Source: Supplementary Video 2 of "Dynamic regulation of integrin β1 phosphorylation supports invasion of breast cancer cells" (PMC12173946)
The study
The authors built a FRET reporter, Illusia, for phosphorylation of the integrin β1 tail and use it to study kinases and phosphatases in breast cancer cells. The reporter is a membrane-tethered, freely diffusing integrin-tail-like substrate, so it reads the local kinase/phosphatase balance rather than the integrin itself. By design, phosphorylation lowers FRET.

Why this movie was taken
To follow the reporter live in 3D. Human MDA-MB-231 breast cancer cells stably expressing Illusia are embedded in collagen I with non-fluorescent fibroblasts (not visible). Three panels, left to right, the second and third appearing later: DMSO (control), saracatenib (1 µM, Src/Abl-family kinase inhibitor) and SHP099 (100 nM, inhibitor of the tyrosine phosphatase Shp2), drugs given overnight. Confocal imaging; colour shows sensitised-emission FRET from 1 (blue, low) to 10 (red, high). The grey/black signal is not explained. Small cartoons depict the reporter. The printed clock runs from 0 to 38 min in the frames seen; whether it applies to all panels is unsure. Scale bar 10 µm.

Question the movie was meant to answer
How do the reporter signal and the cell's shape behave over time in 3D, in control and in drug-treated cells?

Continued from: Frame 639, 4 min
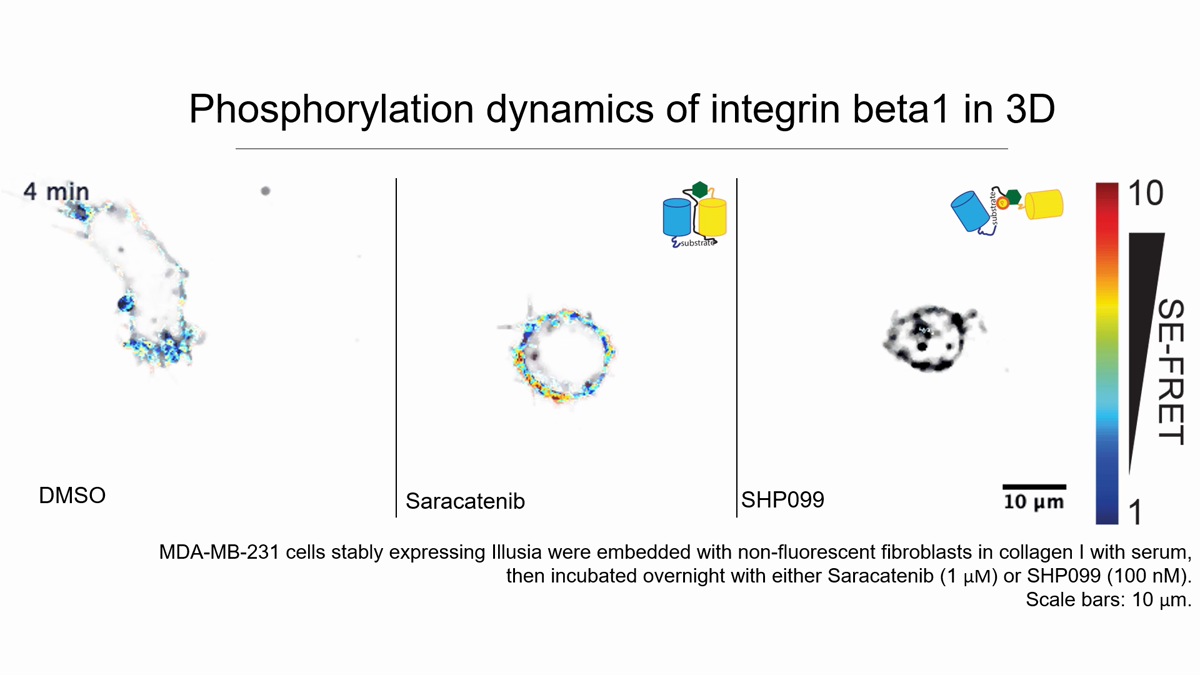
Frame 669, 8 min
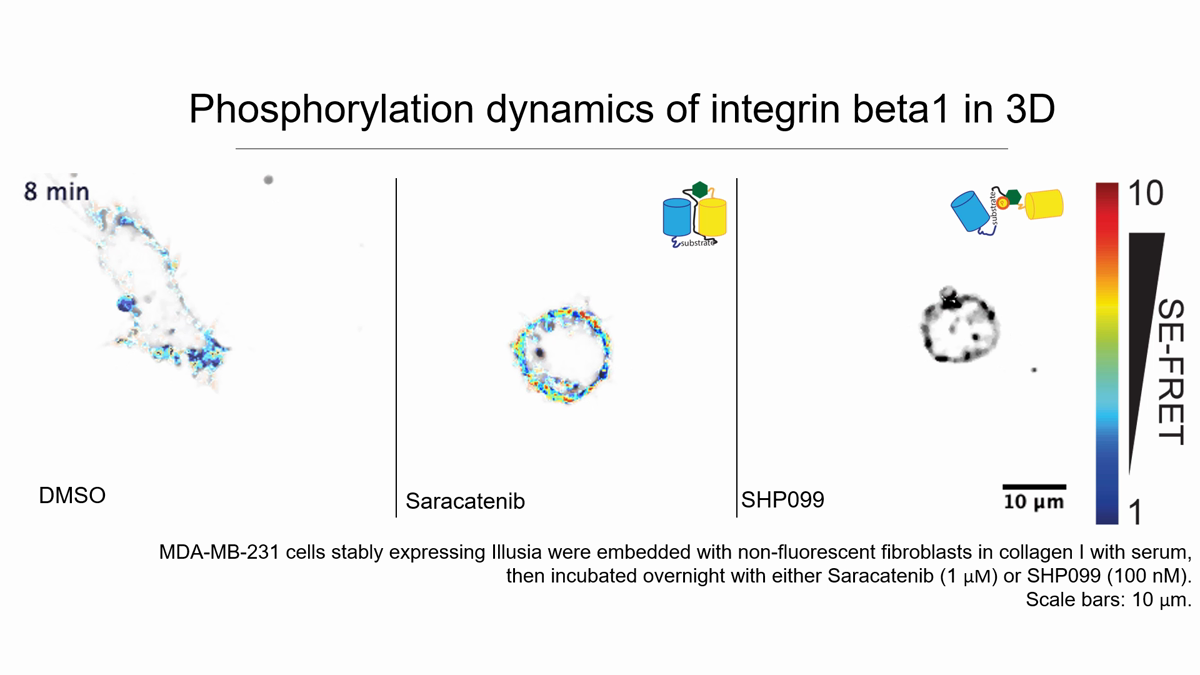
The SHP099-treated cell continues its shift in the same direction, by about 5 µm over two more displayed steps, but without building a front. The knobbly protrusion of 4 min is gone by 6 min, leaving faint fragments ahead, and the cell rounds up again. One interior spot keeps pace while another fades, perhaps leaving the focal plane. The dense membrane gathers at one flank, where a small round bud stands out by 8 min. That resembles a bleb, so this could be weakly adhesive, amoeboid-like movement, though a bud at the flank need not drive it. Drift is now a stronger alternative: a speck ahead of the cell, if it is the same one, shifts almost as far in the same direction.

The membrane still lacks an interpretable FRET readout, so Shp2's effect on the reporter remains open.

The saracatenib-treated cell is replaying its 0 and 2 min frames: its long spike retracts and high FRET passes from one flank to scattered points around the rim, again showing a local, unpolarised balance. The control cell is replaying its turn.

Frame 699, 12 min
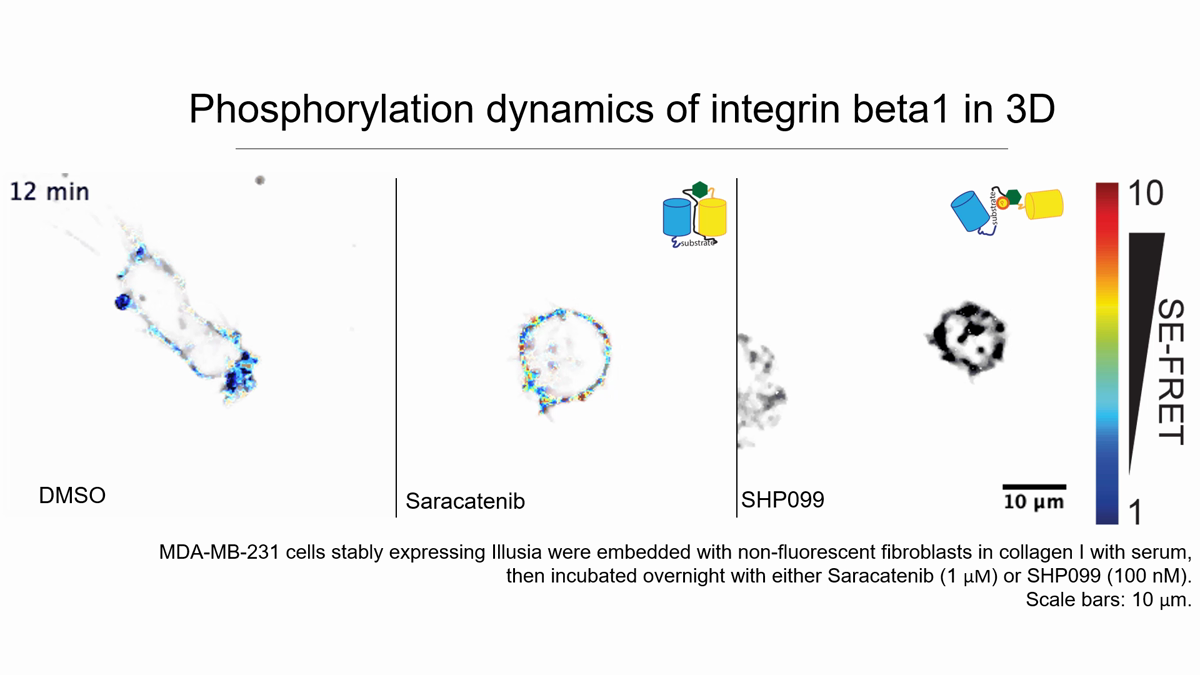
The SHP099-treated cell stops travelling: it shifts about 2 µm further by 10 min, then barely moves by 12 min. Since its panel appeared it has moved about 12 µm in one direction, nearly its own diameter, while staying round and building no lasting front. That would fit weakly adhesive, amoeboid-like migration, but drift of the gel or stage would look similar and no fixed landmark separates them. The flank bud is gone by 10 min, consistent with a short-lived bleb, although it may have left the focal plane. By 12 min the cell has an irregular, thickened rim with several short points and dense interior patches. This could be cortical ruffling and internalised membrane. A change in focal plane is at least as likely, because a neighbouring cell or cell fragment appears abruptly at the same moment. Its FRET remains uninterpretable, so the signal still cannot show how Shp2 affects the reporter.

The saracatenib-treated cell stays in place, replaying its 4 and 6 min frames: high FRET moves from one flank to scattered points, and a short protrusion forms at its rim, still without polarity. The control cell is replaying its densely low-FRET front.

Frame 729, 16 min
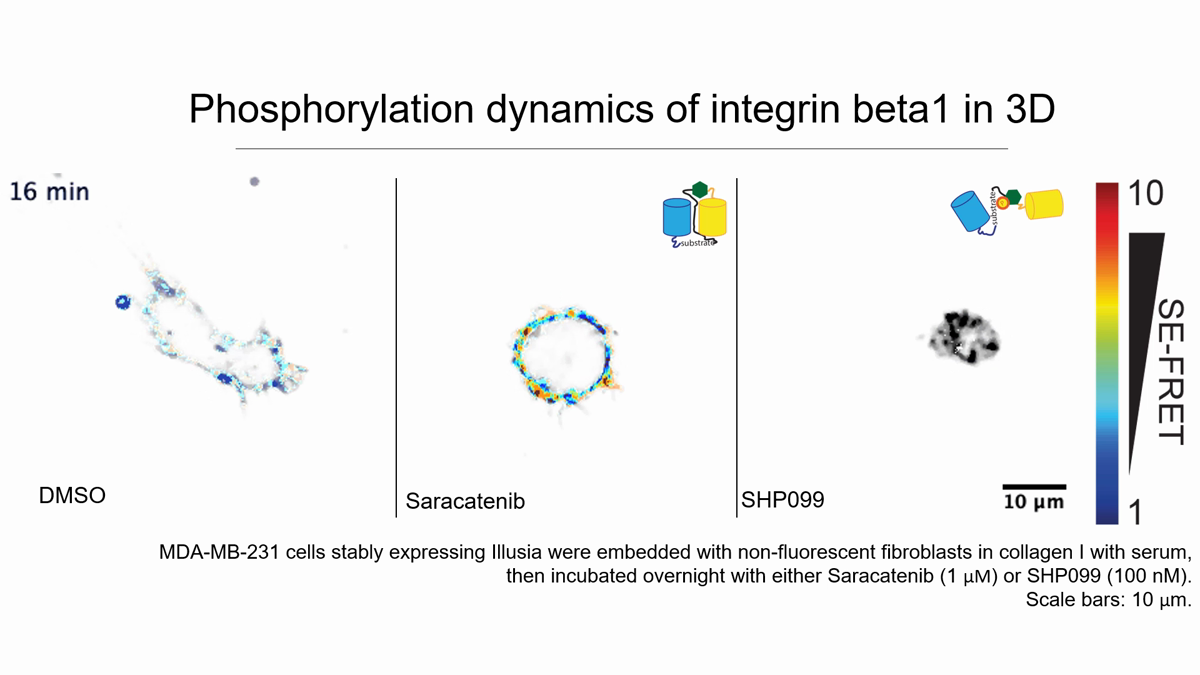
The SHP099-treated cell stays where it is, and its apparent reorganisation now looks largely like a change in which part of the cell is being sectioned. The neighbouring cell or fragment is gone by 14 min, too abruptly for migration, and the hollow rim gives way to a clump-filled profile that by 16 min is oval and about 30% smaller in area. A section moving from the cell's middle toward its upper or lower cortex would do this; real contraction or ruffling could add to it, and the clumps may be membrane folds or internal compartments. A faint, short point persists at one side, but no front forms. A few FRET values just below mid-scale appear on a small bump at 14 min and are lost by 16 min, which is too little to judge Shp2's role.

The saracatenib-treated cell also stays in place, replaying its 8 and 10 min frames. Its earlier protrusion retracts, then short spikes and high-FRET bumps ring a mixed rim in which high values come to outnumber low ones: local phosphatase dominance without polarity. The control cell is replaying its front's lull.

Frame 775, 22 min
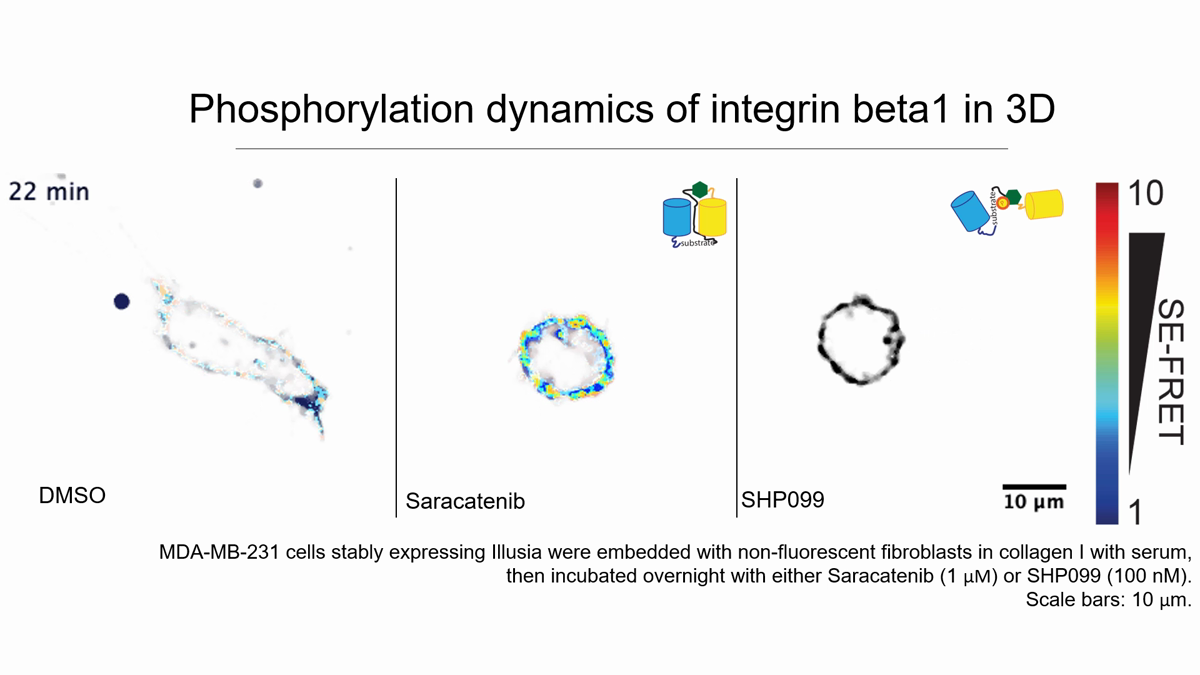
The SHP099-treated cell most likely did not round up and jump. By 22 min a larger, nearly smooth profile lies about 12 µm away, far too abrupt for migration at its earlier pace. It resembles the round cell with which this panel began but is not the same frame: it lies about 5 µm further back along the path the cell later took. The panel has therefore probably restarted at an earlier point of its recording than the one first shown. The clock then does not govern this panel, and its earlier times and speeds are provisional.

Before that, the cell's hollow rim returns by 18 min and its clumps gather on one side, tapering to a short point by 20 min. The whole outline shifts about 4 µm toward that point, back along its earlier path. This suggests brief polarity, though refocusing and drift remain alternatives. Only traces of low-range FRET appear, so Shp2's effect on the reporter stays open.

The saracatenib-treated cell stays in place, replaying its 12 to 16 min frames: a high-FRET flank gives way to mixed low and intermediate values, and blunt bumps form. Phosphatase dominance remains local and transient. The control cell is replaying its low-FRET front's recovery.

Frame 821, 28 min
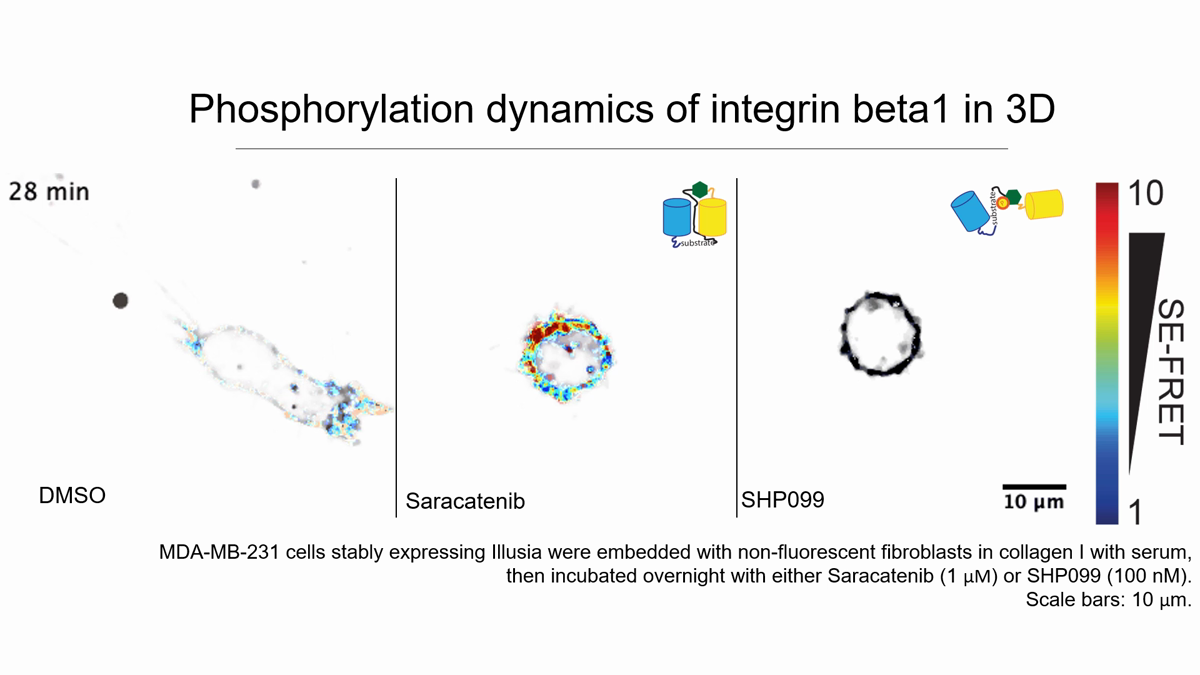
The SHP099-treated cell stays round and active only at small scale: it shifts about 2.5–3 µm by 24 min, then scarcely moves. Membrane clumps lie against one flank until 26 min. By 28 min small bumps ring the cell and faint interior patches remain, consistent with local blebbing or membrane uptake, or with a slightly different section. No front forms. The brief shift could be drift. These profiles have not been shown before, and the cell is approaching the position and form in which this panel first appeared, so they probably supply the opening of its recording. At 28 min traces of FRET appear along the bumpy rim, all at the bottom of the scale. They favour phosphorylated reporter, but cover only a few per cent of the signal, so Shp2's effect stays open.

The saracatenib-treated cell swings toward phosphatase dominance: its mixed rim gains high-FRET patches along one flank by 26 min, which are concentrated in a band over the adjoining shoulder by 28 min. This is a replay of its rise at 20 and 22 min in the first pass, not a recurring cycle.

The control cell replays its spreading front.

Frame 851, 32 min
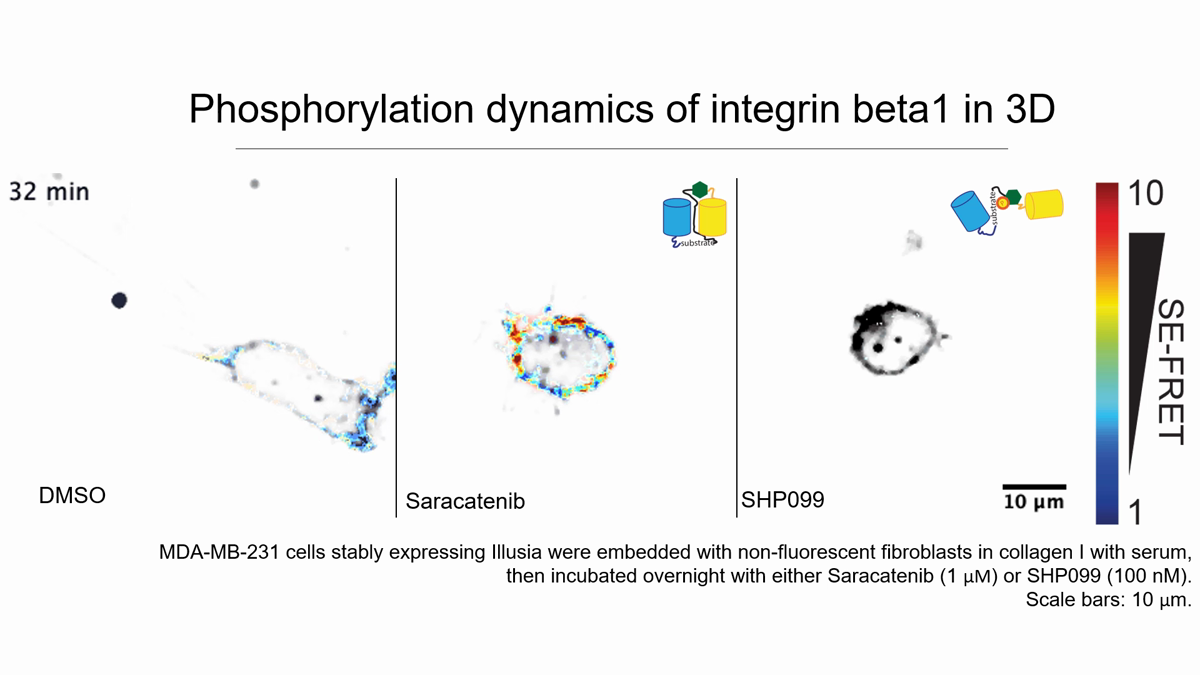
The SHP099-treated cell concentrates membrane on one side and extends a short spike from the other, a brief asymmetry rather than a migrating front. At 30 min the cell is smooth and slightly oval, with thickened, infolded membrane on one flank, after shifting about 2 µm. By 32 min the densest signal is on the opposite side, above two round interior spots that are probably internal compartments, and the cell has hardly moved. A faint fragment appears nearby at the same moment, so a changed section may contribute to the switch. These are the same frames shown at 36 and 38 min when the panel opened, so the recording now runs through from the round cell at 22 min into that opening, and the cell moves one way throughout. The FRET readout is still too sparse to judge Shp2's role.

The saracatenib-treated cell's high-FRET shoulder breaks up by 30 min. By 32 min the cell is broader, with ragged spikes and high FRET along one flank and part of an adjoining side, while low FRET persists elsewhere. This replays its 24 and 26 min frames, so the local, shifting phosphatase dominance is not new evidence. The control cell replays its low-FRET arms.

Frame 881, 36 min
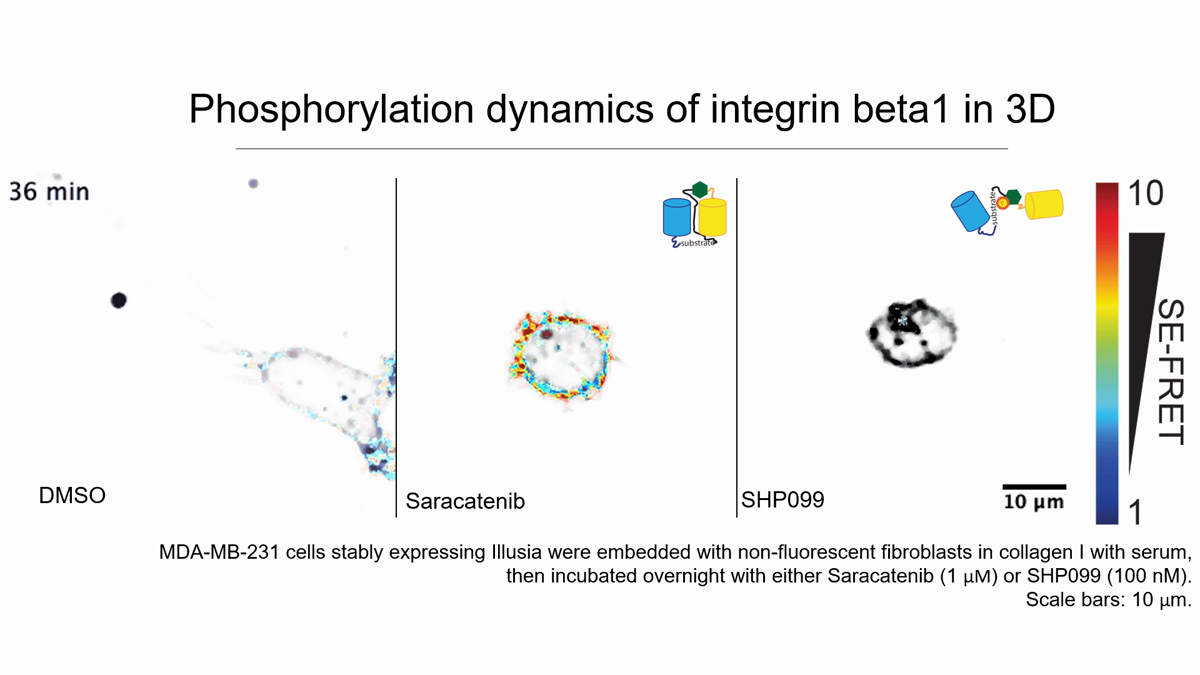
The SHP099-treated cell again gathers membrane into a ragged mass on one flank while losing its opposite spike. By 36 min the mass is more compact, the outline wider, and the cell and its paired interior spots have shifted about 3 µm away from that flank. This is a replay of the frames that followed 38 min in the first pass. They now run on without a clock restart, which confirms that the mass forms between consecutive frames. Rapid cortical folding could explain it, though refocusing remains possible. The mass again shows only a few, mostly low-range FRET values; being a replay, they add no independent evidence about Shp2.

The saracatenib-treated cell stays in place. Its high FRET falls at 34 min, then returns on several sides by 36 min, replaying its dip at 28 and peak at 30 min in the first pass. Phosphatase dominance is therefore fluctuating rather than fixed.

The control cell replays the weakening of its low-FRET front.

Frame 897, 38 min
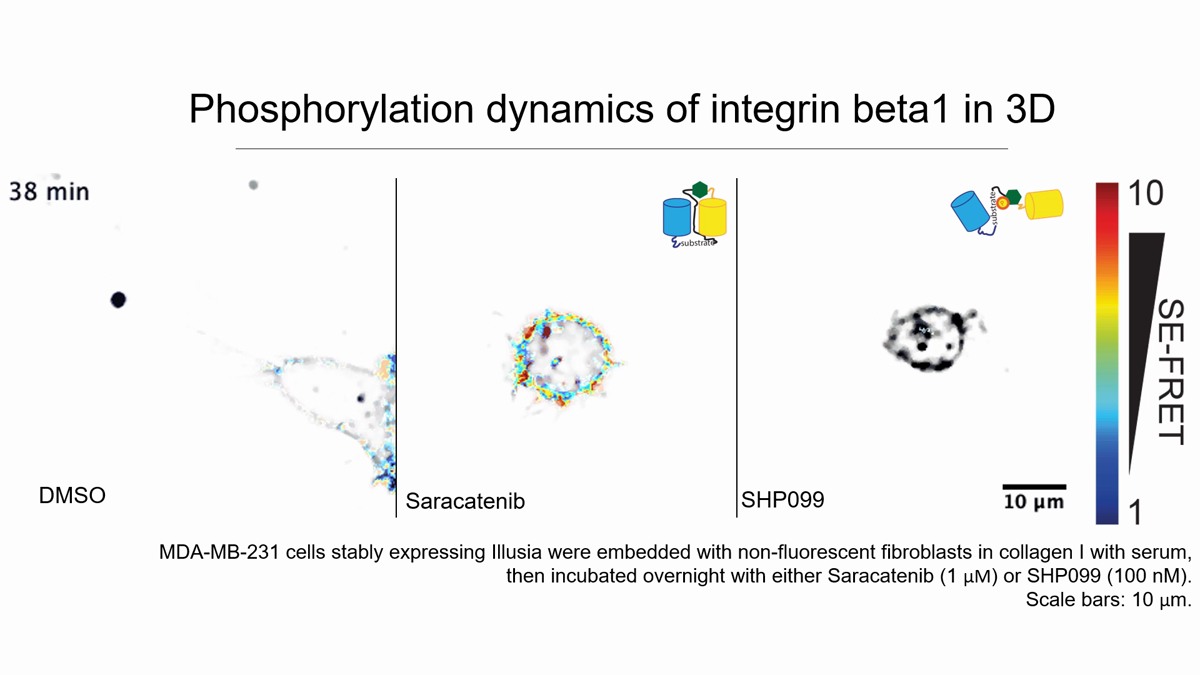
The SHP099-treated cell again draws its cortical mass inward and extends a short, knobbly protrusion, thick at its base, from another part of its rim. This matches the first pass at about 4 min, so it is a replay, but it weakens the drift explanation for this step: the paired interior spots move nearly 4 µm while the rim behind follows by about 3 µm and the body's front by less. Drift alone would move everything equally, so the cell is at least partly deforming, probably through cortical contraction or cytoplasmic flow. The shrinking mass keeps a few low-range FRET values. The protrusion has none, so Shp2's effect there remains unreadable.

The saracatenib-treated cell lengthens thin spikes without travelling. Its high-FRET upper rim breaks up, leaving phosphatase-leaning patches on one flank and a lower bump. This replays its 32 min frame from the first pass: local reporter balance fluctuates without organising a front.

The control cell replays its rear retraction, with low FRET in one front arm.

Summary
Illusia reports the local balance between kinases and phosphatases acting on an integrin-β1-like tail; phosphorylation lowers FRET. In the control cell this balance is polarised. Low-FRET, kinase-dominant membrane occupies the lobed front at 0 min, weakens near 16 min, returns by 20–22 min as a dense cap, and breaks up by 34 min, leaving patches in the front arms at 38 min. A smaller low-FRET zone persists at the rear as it narrows and retracts. The late fading is partly uncertain: a still particle beside the track also loses its FRET values after about 18 min, and the front leaves the field. The cell travels more than its own length, its centre covering about 34 µm by 30 min. Src-family kinases probably help turn adhesions over at both ends, but adhesions are not visible.

The saracatenib-treated cell, first seen at 38 min, stays round and in place within about 2 µm, extending short-lived spikes. High FRET shifts between patches around its rim, peaking at 30 min, alongside persistent low FRET. The SHP099-treated cell stays mostly round and shows almost no FRET values, yet it is not stationary: put in order, its frames carry it about 17 µm one way, more than its own diameter, before it pauses and comes back about 5 µm. The saracatenib panel loops after 23 time points and the SHP099 panel after 17, so the printed clock, which follows the control's 20, does not time them. Later passes repeat the same cells.

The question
The movie answers partly. For the control, 0, 4, 22 and 38 min clearly show directed migration with low FRET concentrated at a changing front and, less strongly, the rear. For saracatenib, the first 38 min frame and the 22 and 30 min frames of its first pass show a round, stationary cell with more high FRET: about 15–50% of its readable membrane is in the upper part of the scale, against mostly under 15% in the control, as expected if Src/Abl kinases phosphorylate the reporter, but incompletely and variably. In other work, depleting c-Src also reduces migration of MDA-MB-231 cells (PMC4537031). For SHP099, 4 and 22 min show shape change without a lasting front; sparse values, mostly at the bottom of the scale, and the authors' open-reporter cartoon suggest phosphorylation, but do not demonstrate it. Its travel may be migration or drift. With one cell per condition and no pre-drug frames, drug effects on shape or movement cannot be established.

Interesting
1. The control's low-FRET front persists for minutes although the reporter diffuses freely, and it rises and falls. Continual local phosphorylation could sustain it. Moderately sure; optogenetic Src inhibition at the front, with a non-phosphorylatable reporter as control, would test this.

2. Some thin leading structures (18 and 28 min) read higher FRET, with low-FRET membrane behind the 28 min spike. New protrusions may begin phosphatase-dominant, favouring talin binding before kinases arrive. Low confidence, because thin structures are noisy; faster FRET-lifetime imaging with talin and paxillin markers would help.

3. Both inhibited cells are round, but only the SHP099-treated one changes place, and during one step its interior spots shift further than its rim as a cortical mass shrinks. Shp2 inhibition may impair a stable front while leaving contractility, and so weakly adhesive rounded movement, intact; MDA-MB-231 cells are reported to shift toward amoeboid behaviour in 3D culture even without this drug (PMC11327030). Low confidence, given one cell, possible drift and refocusing; volumetric imaging of many cells before and after drug, with myosin and endosome markers and fixed collagen landmarks, would separate deformation, drift and internalised membrane.

